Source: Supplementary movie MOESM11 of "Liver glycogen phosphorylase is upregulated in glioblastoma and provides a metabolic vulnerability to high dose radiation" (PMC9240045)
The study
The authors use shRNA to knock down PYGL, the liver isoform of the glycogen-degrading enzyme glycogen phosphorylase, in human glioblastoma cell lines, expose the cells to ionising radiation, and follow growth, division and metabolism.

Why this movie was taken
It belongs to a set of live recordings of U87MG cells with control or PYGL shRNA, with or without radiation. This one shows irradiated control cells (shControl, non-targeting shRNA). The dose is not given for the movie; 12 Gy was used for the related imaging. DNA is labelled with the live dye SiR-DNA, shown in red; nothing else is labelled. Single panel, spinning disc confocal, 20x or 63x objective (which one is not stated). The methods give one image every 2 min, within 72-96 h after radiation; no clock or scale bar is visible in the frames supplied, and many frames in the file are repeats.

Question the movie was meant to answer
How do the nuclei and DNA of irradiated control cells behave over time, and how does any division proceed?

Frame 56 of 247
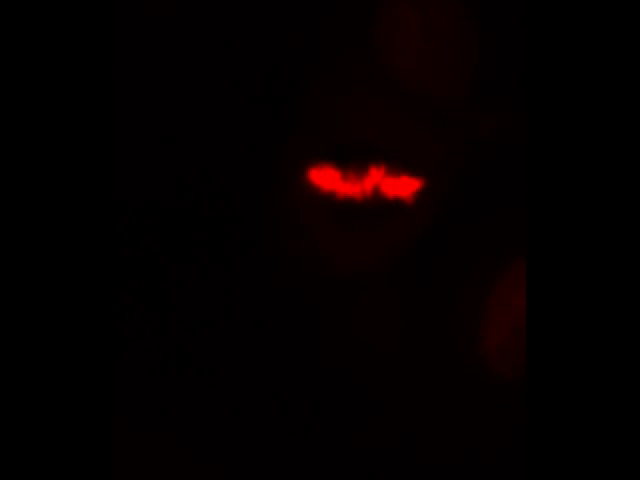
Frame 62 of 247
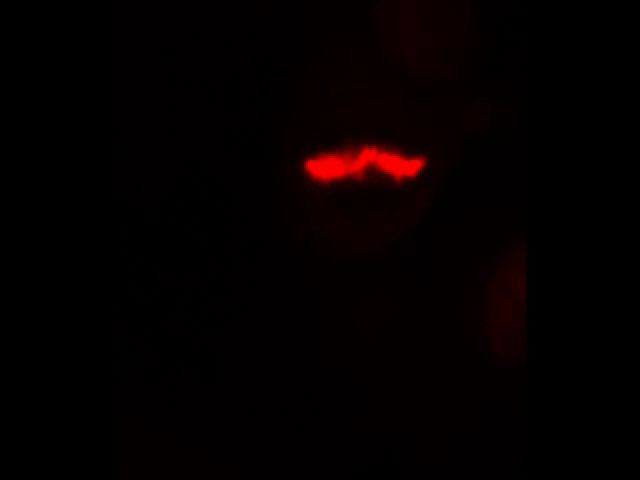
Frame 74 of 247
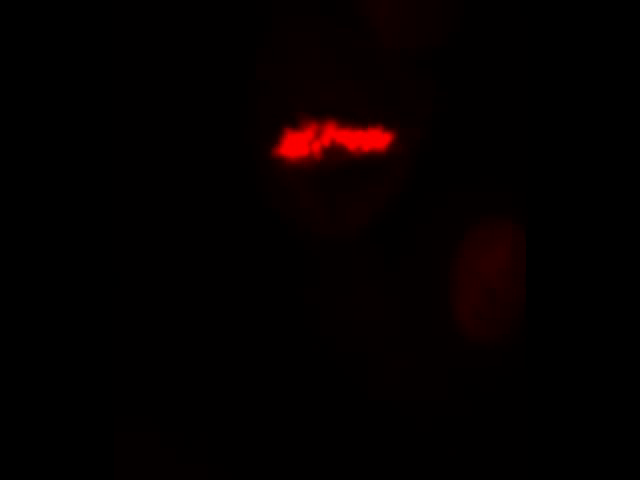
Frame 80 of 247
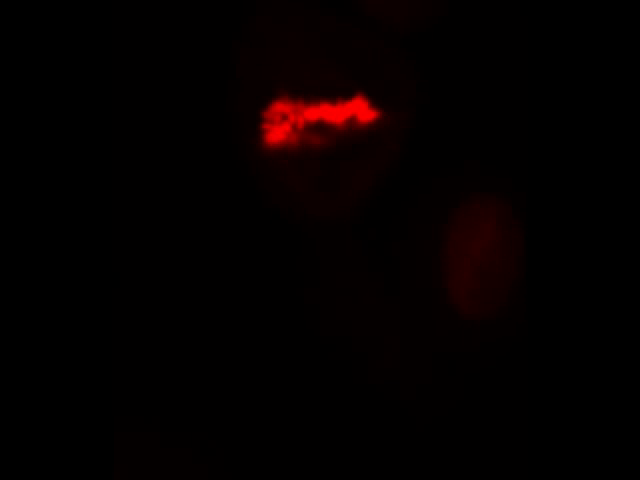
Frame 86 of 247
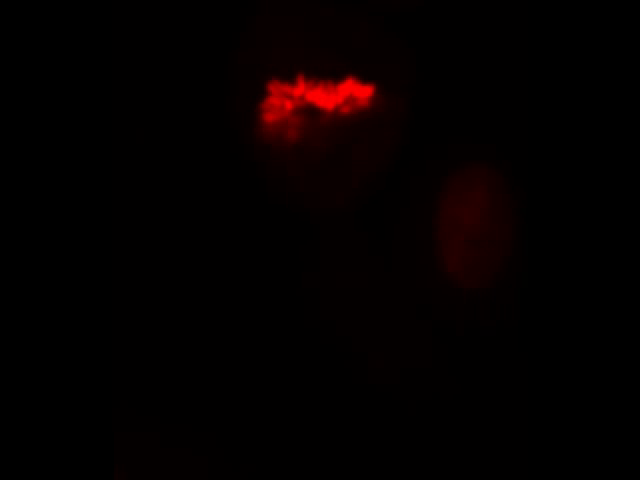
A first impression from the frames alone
A plate that looked bipolar ends in a three-way anaphase after a long delay. Seen: the chromosomes form one nearly straight band by frame 56 and again at 146-152. The band nevertheless splits at about 170, and three separate dense groups and three cytoplasmic lobes follow by 188-192. By the notes' count, chromatid separation comes 26 images after envelope breakdown, against 7 in two companion control cells. Inference: either extra poles were clustered into a pseudo-bipolar spindle and later came apart, or a pole split during the delay. The two differ in cause: inherited or amplified centrosomes versus damage acquired in mitosis. Limits: one cell, one optical slice, no spindle label, and equal frame intervals are assumed across movies.

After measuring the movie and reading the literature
Irradiated cell's flat plate opens, then splits three ways
In one irradiated brain-tumour cell the chromosomes lined up in what looked like a normal flat plate, which frayed and opened before the cell, after about four times as many images in mitosis as three companion cells, split its chromosomes three ways, much as already described for other multipolar cell divisions.

The test that would settle this, a count of centrosomes or spindle poles in z-stacks, cannot be run: only DNA is labelled, in one slice. The sequence is seen in 1 of the 5 dividing cells, one per movie, so nothing is claimed about irradiated cells as a group.

What is seen. By frames 50-68 the chromosomes form one compact band. It holds 0.75-0.81 of the DNA signal found after separation; 7 of 9 control plate images give 0.76-0.82. At frame 56 there is almost no haze beside it. From frame 80 the left end frays and haze builds on one side, to about 0.15 at frames 110-122. At 158-164 a V or Y is visible. Separation follows near frame 170, and by 188 three groups lie 109-131 degrees apart in three lobes. That makes a tripolar anaphase far likelier than a tilted two-way one. Breakdown to separation takes about 26 images, against 5-7 in three companion cells that divide in two, one of them irradiated. Minutes are unknown.

What goes against it. The straight band at 146-152 has under half of the DNA in the slice, so it cannot be counted as a second full plate, though a tilted one is possible. Similar one-sided haze (0.030-0.047) was there at frames 26-38, before the plate, and an irradiated two-way control reaches 0.031. The post-separation reference is itself partly out of focus, so the ratios are upper bounds. Three poles hidden throughout therefore keep about 25%.

Cause is inferred. The plate frays about 12 images after breakdown and some 15 images of waiting follow. A long delay that then split a pole fits this order less well. Whether opening caused the delay is untested: the irradiated knockdown cell also ends in three lobes, without a plate, about 11 steps after breakdown. Extra poles briefly clustered is my first choice (about 40%); a pole splitting in mitosis is close behind (about 30%).

The source paper calls an irradiated control video of this set mitotic catastrophe and shows a two-way division for irradiated control in Fig. 3E; I found no report there of the tripolar split, the plate before it or the timing. The nearest paper, PMC2289843, filmed 12 multipolar HEK293 mitoses with metaphase of 91 instead of 34 minutes and polarity switches in seven, bipolar metaphase among the states. What is left as new is one example in an irradiated U87MG cell: a fair illustration, a modest lead.

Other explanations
(1) A pole split or centrioles disengaged during mitosis, from DNA damage or cohesion loss (about 30%). For: irradiated cell; fraying precedes plate rotation, the order in PMC3149067; DNA damage can cause centriole disengagement (PMC10482915). Against: opening only about 12 images after breakdown; in PMC3149067 extra poles came 60-344 min after scattering, here a V/Y is seen about 13 images after fraying (interval uncertain). The irradiated MOESM12 cell was neither delayed nor multipolar (n=1).
(2) Three open poles throughout, hidden by the slice (about 25%). For: single slice; the 146-152 band may be just this; same-side haze at 26-38, before the plate; in-slice ratios are upper bounds. Against: 0.75-0.81 of the DNA in the slice at 50-68 and almost no haze at 56.
(3) Tilted two-way anaphase with fragments (about 3%). Against: three groups near 120 degrees, three lobes.
(4) Focus or splice artefact (about 2%). Focus change is real and may explain part of the dimming at 110-122, but not three lobes.

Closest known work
PMC2289843 (opened), nearest: live H2B-GFP imaging of 12 multipolar HEK293 mitoses; metaphase to anaphase 91 min against 34 min in bipolar; seven showed one or more polarity switches; bipolar metaphase is listed as a state in the flow chart. Same: delay, changing configuration, multipolar end. Left as new: only one example in an irradiated U87MG cell.
PMC3149067 (opened): extended metaphase, scattering, then rotation and extra poles; differs in cause and time course.
PMC10482915 (opened): DNA damage gives centriole disengagement and multipolar spindles in HeLa, benzo[a]pyrene as main agent in the live imaging.
PMC5474744 (opened): mitotic delay fragments centrosomes in RPE1; most stay bipolar through HSET.
PMC2719800 and PMC6721694 (search openings only): pole coalescence, the opposite direction; multipolar divisions after heat.

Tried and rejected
Rejected: tilted two-way anaphase, by angles and lobes. Not accepted as a full second plate: the 146-152 band, with under half the DNA in the slice, though a tilted re-formed plate is not excluded. Dropped: pole counting from cytoplasmic dim zones, too weak under compression. A fixed-threshold off-plate count failed between movies of different brightness (other4 control about 1,300, main frame 56 only 72) and was replaced by a plate-normalised one. Fate of the lobes: by 212-242 the right and lower masses seem to share cytoplasm, so completed three-way cytokinesis is not claimed. DNA shares of the groups (258k/99k/325k) are not usable because one is partly out of focus. Corrected from my first draft: seven, not eight, of nine control plate images fall in 0.76-0.82.

